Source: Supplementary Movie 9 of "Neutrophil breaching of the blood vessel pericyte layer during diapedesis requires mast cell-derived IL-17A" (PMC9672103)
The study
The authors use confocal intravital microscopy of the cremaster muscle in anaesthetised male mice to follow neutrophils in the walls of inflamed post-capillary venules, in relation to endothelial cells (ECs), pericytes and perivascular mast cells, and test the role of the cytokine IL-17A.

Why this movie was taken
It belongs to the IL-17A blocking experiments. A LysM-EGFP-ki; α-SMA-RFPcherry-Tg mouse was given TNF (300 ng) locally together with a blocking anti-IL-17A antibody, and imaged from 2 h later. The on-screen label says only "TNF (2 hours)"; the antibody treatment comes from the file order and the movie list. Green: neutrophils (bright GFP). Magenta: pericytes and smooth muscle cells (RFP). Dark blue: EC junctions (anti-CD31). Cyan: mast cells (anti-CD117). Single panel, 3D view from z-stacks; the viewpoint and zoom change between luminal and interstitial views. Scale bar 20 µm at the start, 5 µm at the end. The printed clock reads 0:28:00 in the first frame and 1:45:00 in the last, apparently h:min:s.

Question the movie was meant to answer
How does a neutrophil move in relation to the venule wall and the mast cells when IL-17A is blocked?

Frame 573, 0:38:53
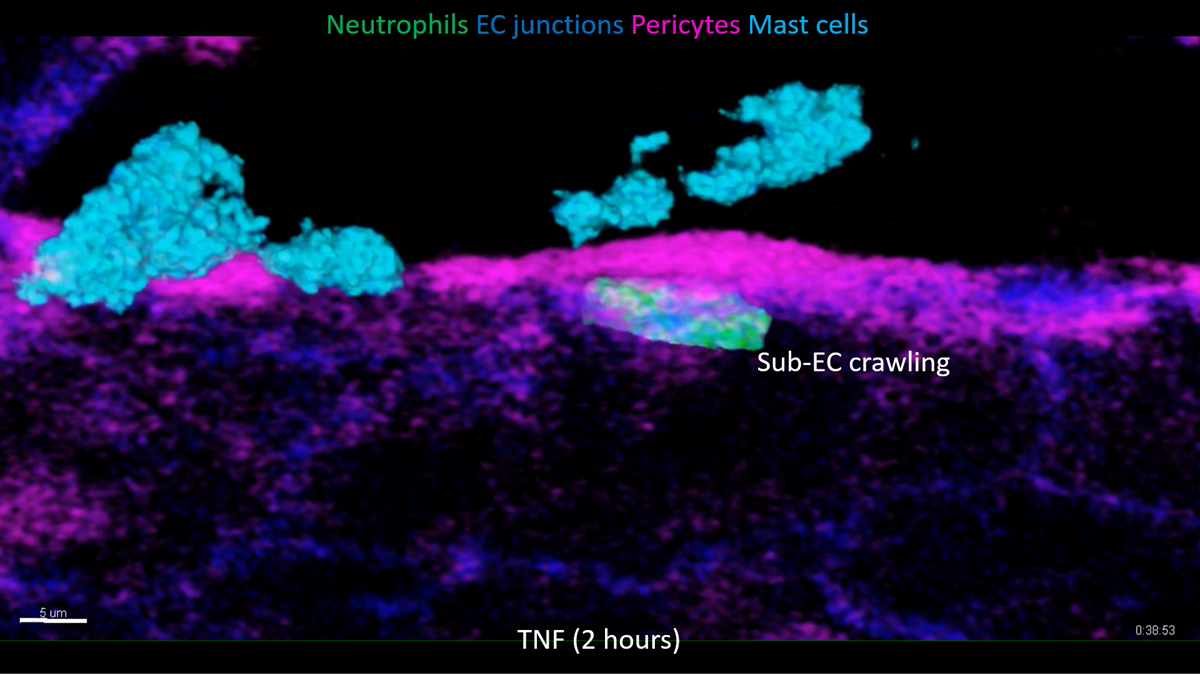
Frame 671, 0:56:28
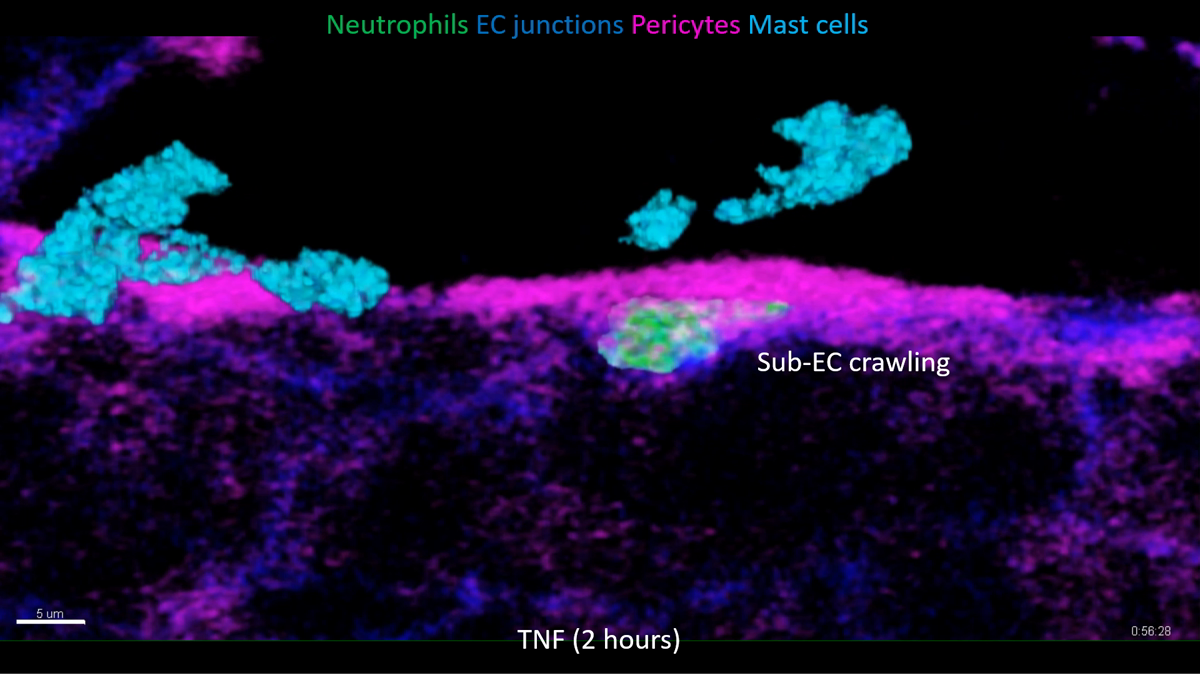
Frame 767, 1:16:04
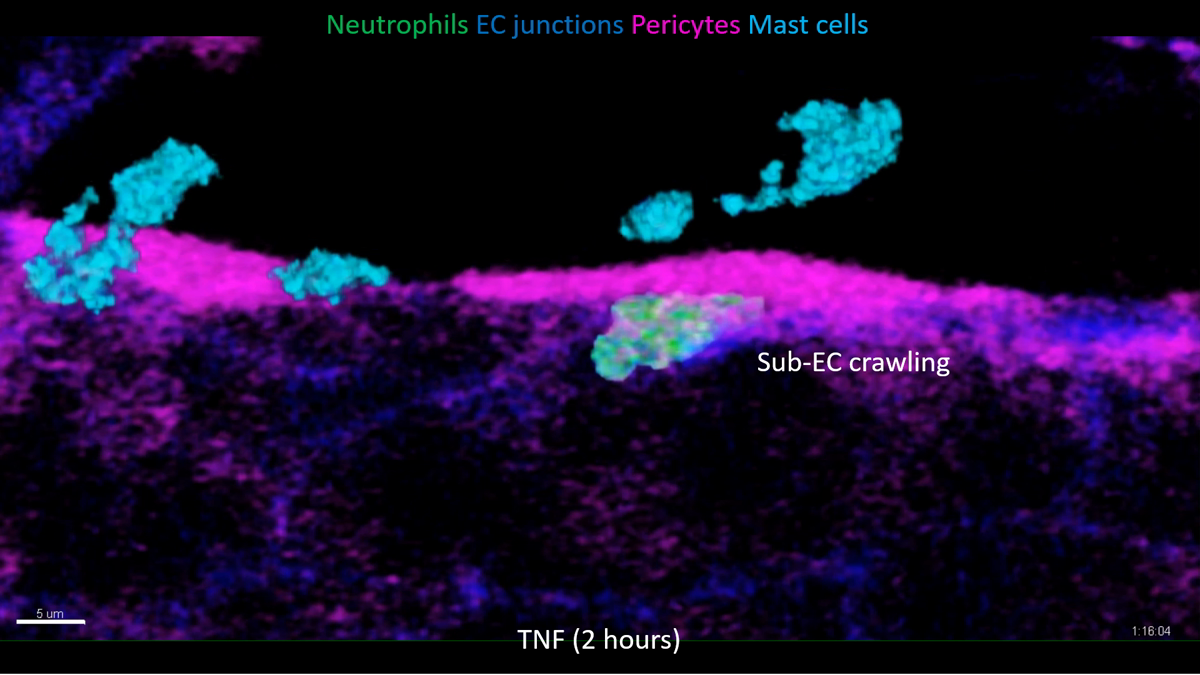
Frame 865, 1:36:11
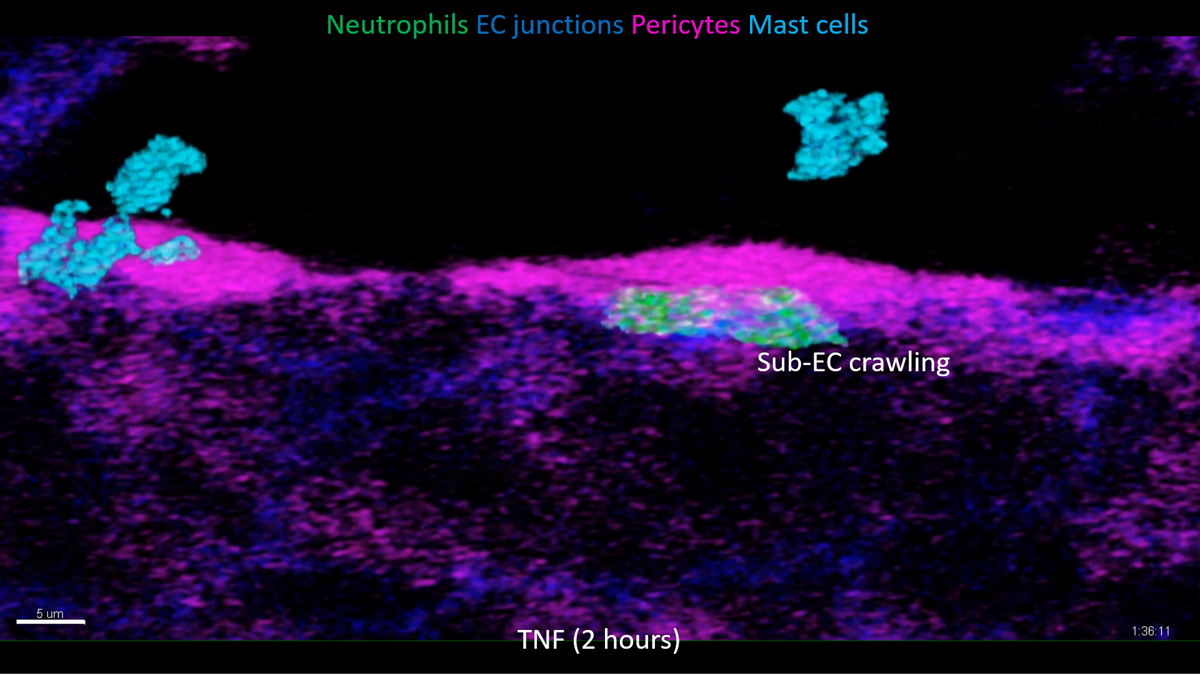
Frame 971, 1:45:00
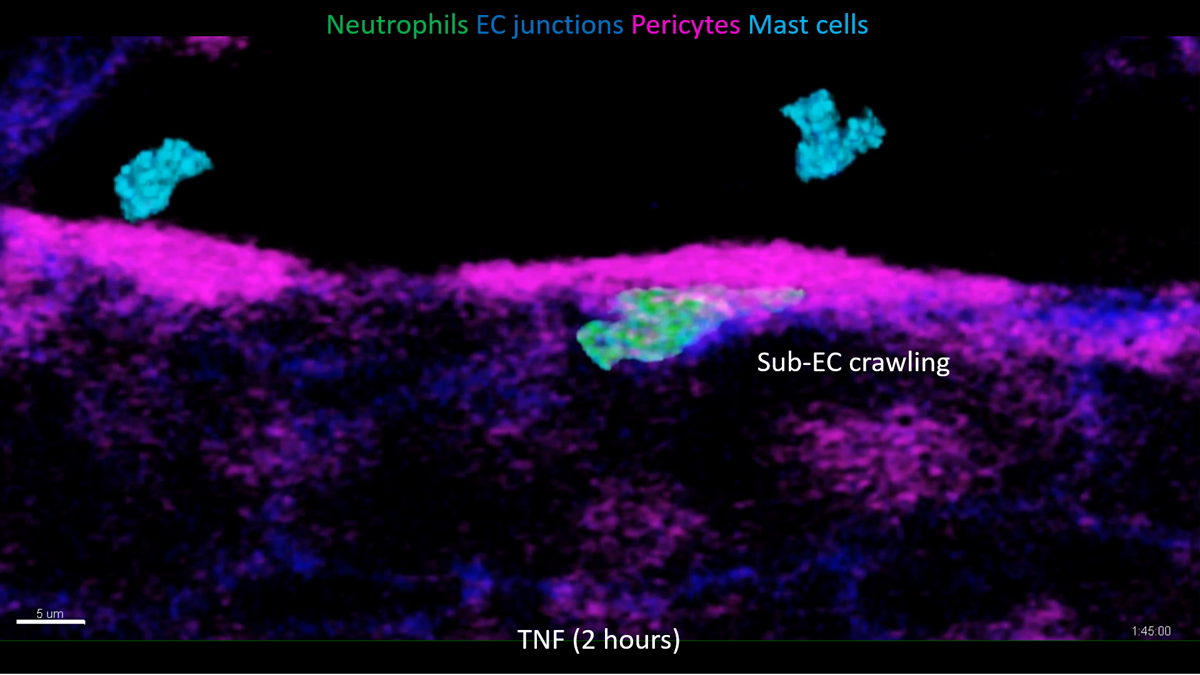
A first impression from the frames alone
A neutrophil that has entered the wall changes shape for about an hour without travelling. Seen: from about 0:42 to 1:45 the compact EGFP body keeps returning to the same place under one pericyte. Its outline lengthens, flattens and forms lobes, and no EGFP lies outside the α-SMA layer. Established: subendothelial neutrophils in TNF venules normally crawl along pericytes to gaps within minutes. Inference: shape activity may be uncoupled from net movement. Loss of a pericyte-borne cue, over-strong adhesion or an incompletely released rear could each cause this, and IL-17A blockade is one possible source. Some of the shape change belongs to luminal neighbours that enter the display.

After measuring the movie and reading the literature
A neutrophil parked in the vessel wall
In one mouse vessel with IL-17A blocked, one neutrophil crossed the vessel lining and then stayed within a few micrometres under one pericyte for about an hour, but its apparent shape changes cannot be trusted because the cell was cut out of the image by hand.

A neutrophil leaving a venule must pass the endothelium, move along the pericytes beneath it and find a gap. The first reader saw one neutrophil, with IL-17A blocked, do the first and then change shape for an hour without travelling. This is one cell in one vessel, with no control-antibody movie and no raw data, so no cause can be assigned.

The lack of travel is real for this cell. Over 62 stacks from clock 0:42 to 1:45 its centre varied by 1.3 um (SD) along the wall, with a net shift of about 1 um. Mean squared displacement stayed near 3-4 um2 up to twenty stacks, then rose slightly, to 6.5. Because the authors cut the cell out by hand, different neutrophils might have taken turns. Movie 8 shows the same vessel uncropped and marks the same entry site. Green is absent there before entry and present in 98% of stacks from 0:42 to 1:35; separate positions on the same wall score 9-59%. The core shifts at most about 1.5 um between ten-minute windows. Against this, two crowded sites on the opposite wall also pass the test, so single-cell identity is likely, not proven. No green lies outside the pericyte here, while the same count detects a neighbour at a marked exit site.

In Movie 3, without the antibody, one neutrophil covers about 28 um in nine minutes and exits. In mast-cell-deficient Movie 7 one cell parks, but after crossing the pericytes.

The shape activity is not established. Thickness fluctuates almost independently between stacks (autocorrelation 0.06), masks have straight cut edges, two renderings differ in size, and the two-lobed shape falls in a displaced stack. Length changes coherently (0.72), so slow lengthening may be real. Merged luminal neighbours were tested weakly, without result.

The source paper covers most of this. The caption says the cell loses directionality and does not cross the pericytes; Figure 3h plots longer duration and lower straightness, but also longer paths, which is not parking. Parking is known: most sub-endothelial neutrophils stay stationary for two hours when CXCL1 is blocked. A lost pericyte cue is the leading inference, hardly ahead of an ordinary slow cell. Figures 4-6, on pericyte CXCL1 and ICAM-1, were not opened.

One caution: this cell's jitter, including mask noise, sums to 89 um. Whether similar noise enters the reported track lengths is untested.

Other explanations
1. Successive neutrophils occupy one site. For: crowded lumen; two opposite-wall sites also look persistent in projection. Against: green in 98% of stacks at this site, core stable to about 1.5 um, other positions on the same wall 9-59%. About 0.12.

2. Shape changes come from hand-drawn surfaces, threshold and z-blur. For: straight edges, near-zero thickness autocorrelation, one bad stack, different sizes in two renderings. Against: length changes coherently (0.72). Main source of minute-scale change, about 0.75.

3. Luminal neighbours merged into the mask. For: lobes hang towards the lumen. Against: mask area does not follow luminal green in Movie 8 (rho -0.04, p 0.76), a weak test without a positive control. About 0.35 as a contributor.

4. Rear not released or over-adhesion. Known in CD31-deficient neutrophils. Nothing of this cell is outside the pericyte, so front-out, rear-stuck is disfavoured; over-adhesion under the pericyte is untested. About 0.1.

5. Ordinary slow tail, unrelated to IL-17A. For: n is 1, chosen by the authors. Against: 63 min exceeds the plotted control durations, at most about 50-55 min by eye in Fig. 3h. About 0.35.

6. Photodamage or a dying cell: not testable.

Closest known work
Nearest, opened: PMC6303217 (passages). Same laboratory, TNF cremaster, same kind of reporter mouse: with anti-CXCL1 most sub-EC neutrophils showed no crawling and appeared stationary over 2 h, with lower displacement and straightness. Same phenotype; the blocked molecule differs. What is left as new is only 1 cell parked under anti-IL-17A, in a movie already captioned as losing directionality.
- PMC6456621 (passages): neutrophils stay between endothelium and basement membrane for more than 20 min without IL-17A blockade. Same compartment, shorter time stated.
- PMC10431918 (passages): CD31-deficient neutrophils fail to detach the uropod at the outer wall. There the front is already outside.
- PMC13694715 (abstract opening only): GPR84 loss impairs detachment from vessel walls.
- PMC3448630 (abstract opening only): pericyte gaps and low-expression matrix regions.

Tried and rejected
- First segmentation clipped the cell top at y=318; discarded and redone.
- Phase-correlation drift estimates from the pericyte were unstable and not used.
- Mask area against luminal neighbours: no correlation, no positive control, clock error about 1 min.
- Persistence test in Movie 8 also picked mast cells, the left TPM-site neutrophil and two crowded opposite-wall sites, so it is not specific to sub-endothelial cells.
- Movie 3 and 7 centroids are coarse; the Movie 7 area jump at frame 298 is a threshold effect.
- Area comparison of the two renderings uses different thresholds and views.
- Literature search for jitter-inflated tracks gave nothing relevant.
- The last two paper reads (source Methods on isosurfaces and stack interval; PMC13694715) failed because the calls ran out.

